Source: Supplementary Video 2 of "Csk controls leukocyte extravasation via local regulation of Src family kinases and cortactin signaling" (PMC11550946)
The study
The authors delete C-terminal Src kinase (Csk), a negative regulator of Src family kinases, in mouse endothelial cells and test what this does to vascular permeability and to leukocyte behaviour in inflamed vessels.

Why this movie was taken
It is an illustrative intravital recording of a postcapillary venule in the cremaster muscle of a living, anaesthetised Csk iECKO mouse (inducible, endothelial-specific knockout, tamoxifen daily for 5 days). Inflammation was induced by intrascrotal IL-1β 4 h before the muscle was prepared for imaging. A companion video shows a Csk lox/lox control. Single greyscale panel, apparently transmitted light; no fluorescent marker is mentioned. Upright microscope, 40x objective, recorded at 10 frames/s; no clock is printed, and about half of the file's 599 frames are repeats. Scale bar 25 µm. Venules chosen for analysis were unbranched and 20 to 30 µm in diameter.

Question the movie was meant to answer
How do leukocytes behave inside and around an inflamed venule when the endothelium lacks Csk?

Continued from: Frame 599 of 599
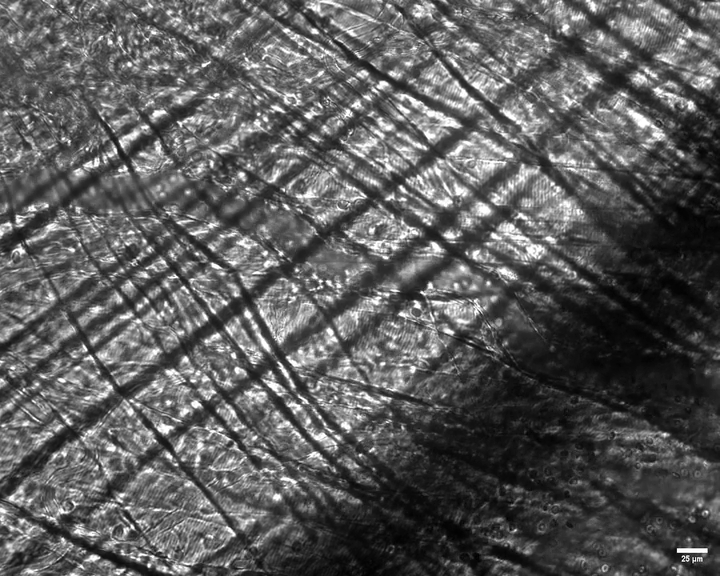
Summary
IL-1β-inflamed venular endothelium displays selectins that slow passing leukocytes, and integrin ligands that can then arrest them before they cross the wall. This movie shows mainly the first step. At the recorded 10 frames/s it lasts about 60 s, and every frame is a new view.

Round refractile bodies, probably leukocytes, roll along the whole visible wall, all in one direction: from the deeply shaded muscle, through the middle segments, and on downstream. They move at about 12 µm/s (middle half of the tracks, 10 to 15 µm/s), while the red cells beside them are blurred. Undisturbed venules of this size carry midstream blood at about 1.4 to 2.2 mm/s in other work (PMC4396399), so the wall is holding these cells back strongly.

Traffic comes in waves: busy in the middle segment up to frame 217, a slow file upstream at frames 217–233, a dense train at frames 363–411, a sparse upstream supply at about frames 430–565, and a partial return at the end. Two cells nearly stall for about 3 s around frames 303–333. Blood flow persists, and I saw neither a lasting adherent layer nor a leukocyte crossing the wall.

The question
In this Csk-deficient venule, leukocytes mostly roll. Along each wall stretch that is clearly visible, roughly 30 to 40 trackable cells pass in the minute, and this is a minimum because muscle fibres hide parts of the wall. No luminal cell that I could follow met the usual criterion of about 30 s without movement. The nearest candidate is a bright body at one downstream wall site from about frame 300 to 430, some 13 s, and it may be more than one cell. Adherent cells under the fibres could be missed.

In the companion Csk lox/lox control, several round cells stay on the wall or creep along it for tens of seconds, while fewer rollers pass. The contrast suggests more rolling and less firm adhesion in the knockout venule, but it compares one vessel with another, in different tissue and perhaps at different flow. Csk loss cannot be named as the cause from these two films. Round cells outside the wall may have emigrated earlier; one beside the middle segment shifts by about 4 to 5 µm around frames 231–361, yet none is seen leaving.

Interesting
1. The near-stalls at frames 303–333 end with at least the upstream cell moving off. Integrins may engage without being stabilised, or selectin bonds may simply be dense at those spots. I am confident of the pauses and not of the mechanism. Blocking β2 integrins, or ICAM-1, in labelled cells tracked at measured flow would test it.

2. Rollers slow to about 10 µm/s along one side of the middle segment but keep about 14 µm/s on the other wall and upstream. Uneven selectin, or lower shear at the bend, could do this. My confidence in the difference is moderate, since the path curves there. P- and E-selectin labelling with flow mapping would separate the causes.

3. From about frame 400, many small bodies drift over tissue far from the venule, and by frames 586–597 they tumble as discs seen face-on and edge-on. They are probably red cells in surface fluid from a bleed elsewhere. I am fairly confident of the identity; the source is unknown, and leakage from this venule is unproven. Ter119 labelling and a wider view would settle it.

